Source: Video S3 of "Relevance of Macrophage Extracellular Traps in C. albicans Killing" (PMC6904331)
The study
The authors incubate mouse macrophages with C. albicans (strain SC5314) in culture. They study phagocytosis and the possible release of DNA outside the cell (macrophage extracellular traps), and what each contributes to killing the yeast.

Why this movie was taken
It is the low-magnification time course of the interaction. Primary mouse peritoneal macrophages (casein-elicited, from the peritoneal cavity) are filmed live with C. albicans in medium containing Sytox Green. Green is Sytox Green, a DNA dye that does not enter cells with an intact membrane, so it marks DNA that is released or in cells whose membrane has become permeable; the dye alone does not tell these apart. The grey image appears to be transmitted light. Single panel, 10× objective (stated amplification 100×). The printed clock runs from 0 to about 2 h 27 min, so 48 frames are about 3 min apart. The ratio of yeast to macrophages is not stated for this movie; there is no scale bar.

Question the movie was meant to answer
Does Sytox Green staining change over time in macrophages incubated with C. albicans, and if so when, in how many cells, and with what shape of signal?

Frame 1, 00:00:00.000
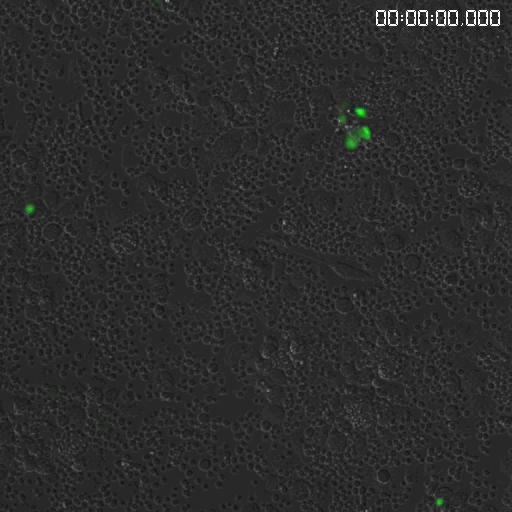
Casein-elicited peritoneal macrophages are meeting a very dense load of *Candida albicans*: the many small round bodies are most likely yeast-form cells, and they far outnumber the larger, low-contrast macrophages lying among them. Macrophages normally recognise β-glucan and mannan in the yeast wall through receptors such as Dectin-1, engulf the cells and attack them in phagosomes with acid, hydrolases and oxidants. *Candida* can resist by switching to hyphae and by damaging the host membrane, including through inflammasome-driven pyroptosis. Some macrophages are also reported to release chromatin as extracellular traps. Sytox Green reports the point where these outcomes converge, DNA that the dye can reach, whether through a leaky membrane or after release.

At the start nearly all macrophages exclude the dye, so their membranes are intact. The exceptions are one cluster of about five stained bodies beside granular debris, two isolated compact spots, and a trace at the field's edge. Their blob-like, roughly nucleus-sized signal, without strands, fits DNA still confined in dead cells, probably lost during harvest or plating, though early yeast damage is possible. Some large cells look granular or packed with small round bodies, which may be yeast already taken up, but at this magnification yeast lying on top would look similar. No hyphae are evident.

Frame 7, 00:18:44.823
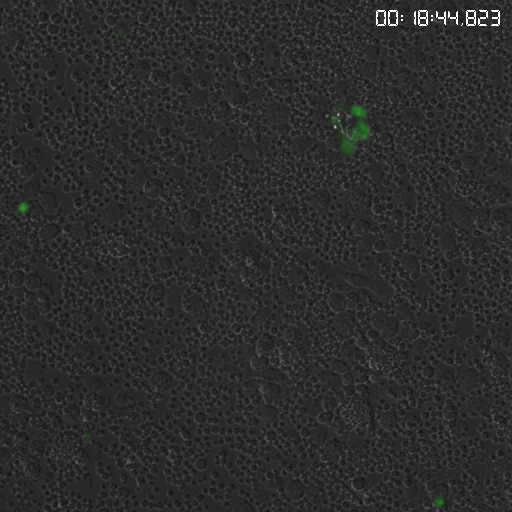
Nearly all macrophages still exclude Sytox Green after about 19 minutes, so contact with this many yeast has not yet caused widespread membrane failure. Meanwhile the yeast layer thickens and bare gaps shrink to about a third of their starting area. Settling from the medium is the likelier cause, because *Candida* usually needs an hour or more to double.

Live cells are remodelling: between about 3 and 6 minutes a spindle-shaped, dye-negative cell pulls in its long tail, rounds into an oval, then flattens and lengthens again. This fits actomyosin-driven rear retraction in a crawling cell, probably a macrophage, though uptake cannot be resolved.

In the dead cluster, the stained nuclei become gradually broader and dimmer. Loosening chromatin could do this, but the isolated spots also weaken, so bleaching or focus drift may contribute. No strands spread outward. A compact body near the lower left is already weakly stained from about 3 minutes; it flares at 15 minutes, in one frame only, and is faint again by 19. Its membrane was therefore probably leaky almost from the start, and the flare is more likely a shift through focus than a new death.

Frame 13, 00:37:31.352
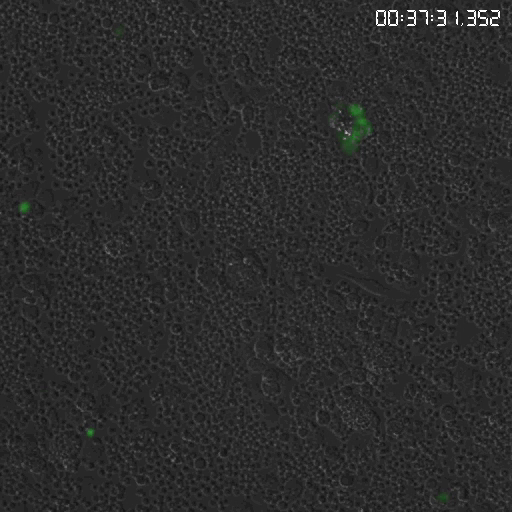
Macrophage membranes are still holding at 37 minutes, and the only gains are in one or two bodies. The lower-left body, weakly stained since about 3 minutes, strengthens between 19 and 28 minutes to several times its earlier level and then holds. Dye binding more DNA behind an enlarging leak would do this, although settling into focus could contribute. It stays compact, without strands. A rounded, granular, dye-negative cell lies just above it, with a thin process or row of small bodies reaching toward it, so a live phagocyte may already be touching it. Near the upper margin another very faint body builds slowly from about 10 minutes, which suggests gradual leakage. The lower-right spot keeps dimming.

In the old dead cluster, the stain becomes patchier and gains small dark gaps, probably yeast lying against or over the softened remains. The neighbouring bright granules keep rearranging, perhaps inside a live phagocyte, though passive jostling is possible.

The yeast are being redistributed into packed areas and smooth patches, without a net gain in bare area. Macrophages may be gathering or engulfing them; drift could also do this. The spindle cell stretches thinner and stays dye-negative. No hyphae are evident.

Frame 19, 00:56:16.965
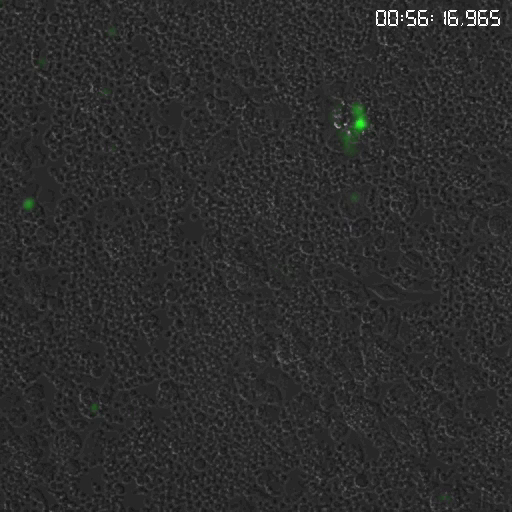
Membrane failure is now reaching more cells, though still only a few. At the edge of the old dead cluster, one compact body brightens sharply between about 44 and 47 minutes and stays bright. This is probably a fresh nucleus becoming accessible to Sytox Green as a cell there dies, perhaps a phagocyte that had been handling the debris. Extra dye entry into an already dead cell is also possible.

Just below the cluster, a weak signal appears at about 44 minutes inside a rounded, macrophage-sized cell and persists, suggesting slower or partial permeabilization. Several very faint spots in the latest frame need confirmation. All signals stay compact, with no strands to suggest traps.

A live phagocyte appears to be reeling in the lower-left dye-positive body. By about 41 to 47 minutes the rounded granular cell above it extends a process down to it; the process widens into a lobe with the body at its tip, then shortens, drawing the body up to the cell by 56 minutes. This fits capture of a dead cell by an actin-driven process, though the image cannot show whether a phagosome closes around it. The spindle cell shifts along its axis, still excluding dye. Hyphae are not evident, but short germ tubes could be missed.

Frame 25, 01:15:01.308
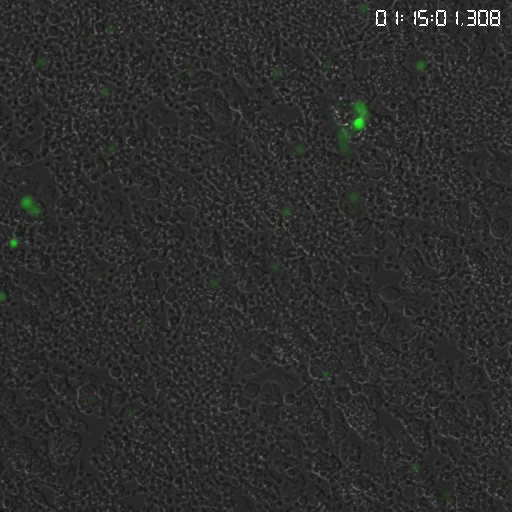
Membrane failure is now spreading through the macrophage population. About a dozen or more new compact Sytox Green signals appear at scattered sites, mostly after about 65 minutes, bringing the total to roughly 25. The scatter suggests that individual cells are reaching a lethal threshold, rather than death spreading outward from the old cluster. Yeast-triggered pyroptosis or direct damage by *Candida* could do this; the dye cannot say which.

The clearest case is a rounded, granular cell touching the old stained body on the left: it excludes dye until about 63 minutes, is plainly stained at 69 and stays so, lying in place throughout. Near the left edge, another body is faint from about 63 minutes and flares at 75, seen so far in one frame only. Many others stay dim, perhaps only partly permeable. Signals remain roughly nucleus-sized, without strands, so confined DNA is likelier than traps.

The lower-left body reaches its rounded cell and fades there, compatible with digestion after uptake, though bleaching or focus could contribute. The spindle cell withdraws its processes by about 62 to 66 minutes and becomes a smooth oval that still excludes dye, so rounding need not mean a breached membrane. The yeast layer looks more linear in places, possibly early germ tubes, but this is unresolved.

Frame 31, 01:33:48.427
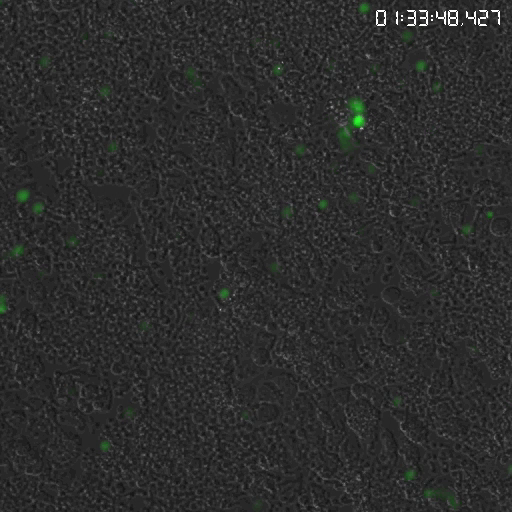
Membrane failure keeps accumulating cell by cell: about twenty more scattered bodies become Sytox Green-positive since 75 minutes, although most macrophages still exclude the dye. Entry speed differs. One nucleus in mid-field shows at most a trace at about 91 minutes and is clearly positive at 94; in the same interval a small bright spot appears near the right edge, beside a smooth, rounded, dye-negative cell. Both suggest abrupt rupture. Others, near the right side and lower left, brighten over several frames, as expected from slower leakage.

The left-edge body that flared at 75 minutes is dim and broader at 78, then brightens slowly at the same site as a patchy, soft-edged signal. A nucleus that burst and spread could do this; a brief shift through focus, followed by slow leakage, is equally possible.

Two signals outgrow a nucleus. Near the lower right, where the old stained body had nearly faded, a curved signal about three nuclei long forms between 78 and 81 minutes. Near the upper left, a faint nucleus-sized signal lengthens to about two nuclei between 84 and 91. Either could be released DNA, but adjoining nuclei would look similar. The left-hand pair separates, perhaps moved by live neighbours or by yeast. Some yeast outlines beside it look elongated, possibly germ tubes.

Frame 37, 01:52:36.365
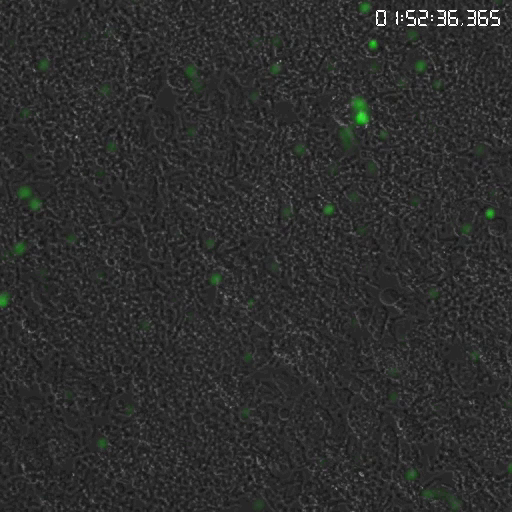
Membrane failure continues cell by cell, with about a dozen or more further compact, mostly dim Sytox Green signals scattered across the field, while most macrophages still exclude the dye. The slow, dim rise suggests gradual leakage in many cells. Near the top right, a signal absent at about 97 minutes appears at 100 and roughly doubles by 106, at the margin of a rounded cell already outlined there. Abrupt rupture of that cell is therefore likelier than a stained cell carried into view. The body near the right edge grows from a small spot to nuclear size within about 6 minutes of appearing, as expected if more chromatin is becoming accessible or swelling. Many signals dip together at 103 minutes and recover, probably from focus.

The two extended signals now diverge. The upper-left one lengthens slowly to about two and a half nuclei and roughly doubles its total signal, so more DNA is becoming accessible there; spreading chromatin or a second leaking nucleus could do this. The curved lower-right signal barely lengthens or spreads, which weakens the case for an expanding trap, though stable released DNA remains possible. The left-hand pair draws closer again, so their motion may be jostling rather than directed transport. Yeast texture looks increasingly worm-like, consistent with early germ tubes that could strain host membranes.

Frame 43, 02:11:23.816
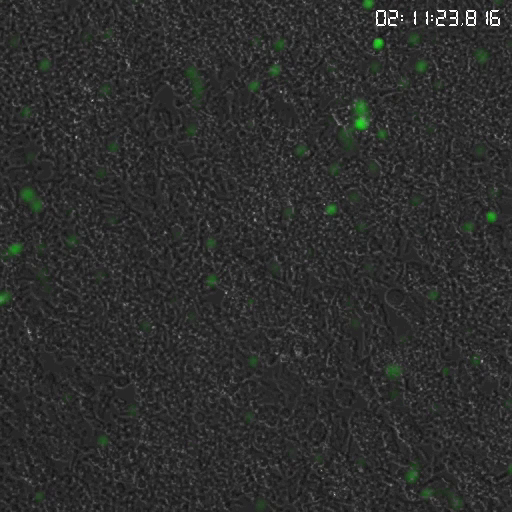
Macrophages keep losing their membrane barrier one at a time: some fifteen or more further, mostly dim bodies become Sytox Green-positive, and several partly stained nuclei become more accessible. The clearest case is a granular, probably yeast-laden cell at lower right: its trace of signal strengthens from about 115 minutes and persists as a broad, soft-edged body. This fits gradual permeabilization with chromatin swelling, perhaps because intracellular *Candida* strains the membrane, though pyroptosis is equally possible. Most macrophages still exclude the dye, including the smooth oval that was once the spindle cell.

Beside the old cluster, a dim nucleus brightens by about 116 minutes and stays stained. Some other signals brighten and dim repeatedly, probably through focus or movement, so I would not count these as new deaths.

The upper-left signal lengthens further, to more than three nuclei, while staying about one nucleus wide. Such steady growth makes DNA spreading from a ruptured cell at least as likely as adjoining nuclei. The curved lower-right signal instead resolves into two brighter ends joined by a dim bridge, which favours neighbouring nuclei. The compact body next to it brightens and gains a dim extension. Several yeast outlines are now straight-sided and a few yeast-widths long, probably germ tubes.

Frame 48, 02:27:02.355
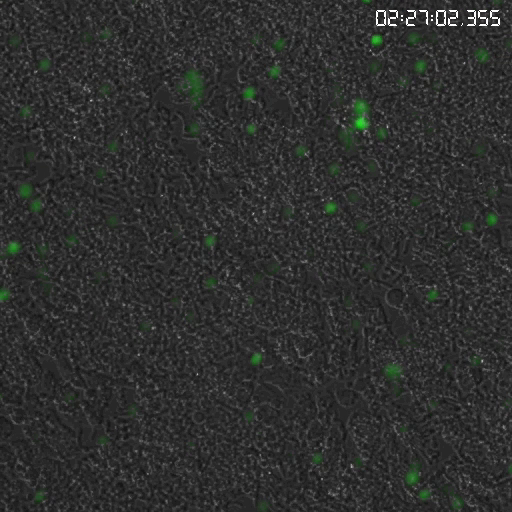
Macrophages are still losing their barrier singly, though fewer new bodies appear than in earlier intervals, and one site now looks more like dispersing chromatin. The upper-left signal stops lengthening but widens from about 2 h 17 min, from one to roughly two nuclei across, and its total signal nearly doubles; a faint fringe on one side lies among small round bodies, perhaps yeast. After nearly an hour of growth, decondensed DNA spilling from a ruptured cell, possibly a trap, is the best fit. Several dead cells broken up by overlying yeast could still look similar. In other work, peritoneal macrophages given *Candida* release fibres or nets of DNA (PMC3934966); none are resolved here.

The curved lower-right signal loses most of its bridge by about 2 h 18 min, leaving two compact bodies, so neighbouring nuclei explain it best. Below a nucleus near the upper-left area, a trace at 2 h 14 min becomes a clear body by 2 h 24 min, consistent with progressive leakage. That nucleus itself brightens, as do bodies in the lower middle, so existing leaks are probably enlarging.

Over the whole movie, staining is sparse for the first hour, then reaches some 80 to 90 scattered, mostly nucleus-sized bodies. Permeabilization in individual cells explains most of this; extruded DNA remains plausible at only a few sites.

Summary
Macrophages meet a dense *Candida* load, which they normally recognise, engulf and attack. The yeast can resist by damaging host membranes or triggering lytic death. Sytox Green marks the outcome: DNA that becomes accessible. At the start, staining is limited to one dead cluster and a few isolated spots. Through 37 min nearly all visible macrophages keep their barrier, while a spindle-shaped cell, probably a macrophage, retracts and re-extends; it later rounds up yet still excludes dye at the end. A few new signals appear from about 44 min. After about 65 min, compact stained bodies accumulate at scattered sites: roughly 25 by 1 h 15 min, about 60 by 1 h 52 min and 80 to 90 at the end, with the rise slowing after about 2 h 11 min. Cells fail individually, some quickly and many gradually, rather than in a wave from the old cluster. One upper-left signal lengthens from about 1 h 30 min and widens from 2 h 17 min into a patchy, soft-edged area. Meanwhile the yeast layer changes from round bodies to a worm-like texture with some elongated outlines, probably germ tubes.

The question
Yes, staining increases, but the movie answers the question only partly. Timing is clear: 0 and 37 min show sparse staining, 1 h 15 min the rise, and 1 h 52 min and 2 h 27 min dozens of positive bodies. The affected fraction cannot be measured, because yeast obscure the macrophages and some signals drift or change with focus. Shape is mostly compact and nucleus-sized, fitting DNA retained in permeable cells. The upper-left area, which grows for nearly an hour to about three nuclei long and two wide, is the best candidate for extruded DNA; the curved lower-right signal splits into two compact bodies by 2 h 18 min. In other work 8.5 to 15% of peritoneal macrophages formed DNA fibres or nets in response to *E. coli* and *Candida* (PMC3934966). No strands are resolved here, so traps are neither shown nor excluded, and killing of yeast is not measured.

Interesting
1. Macrophage permeabilization rises as the yeast texture becomes worm-like, from about 75 min. Germ tubes may be damaging membranes; low confidence, because crowding could look similar, and in the companion higher-magnification movie yeast already carry germ tubes at clock zero and long filaments by 1 h 10 min while most macrophages still exclude dye. Hyphal candidalysin can lyse macrophages without pyroptosis (PMC6189146), and gasdermin D loss lowered *Candida*-induced permeabilization only after 3 h in another study (PMC8602704). Yeast-locked and candidalysin-deficient mutants, with gasdermin D-deficient macrophages, would separate these.

2. Nuclei differ in staining: some brighten within one or two frame intervals, others stay dim for an hour or more. This could mean rupture versus small or repaired leaks. I am confident of the variation, less of the cause, since focus and chromatin state also matter. Z-stacks with a cytosolic dye-loss reporter and a pre-loaded nuclear dye would separate these.

3. A rounded, dye-negative cell at lower left extends a process to a stained body, draws it in between about 41 and 66 min, and the body's signal fades there by 75 to 78 min. A live macrophage is probably clearing a dead cell despite the yeast load. Confidence is moderate for capture and low for digestion; labelled macrophages, a phagosomal acidity reporter and cytochalasin D would test it.

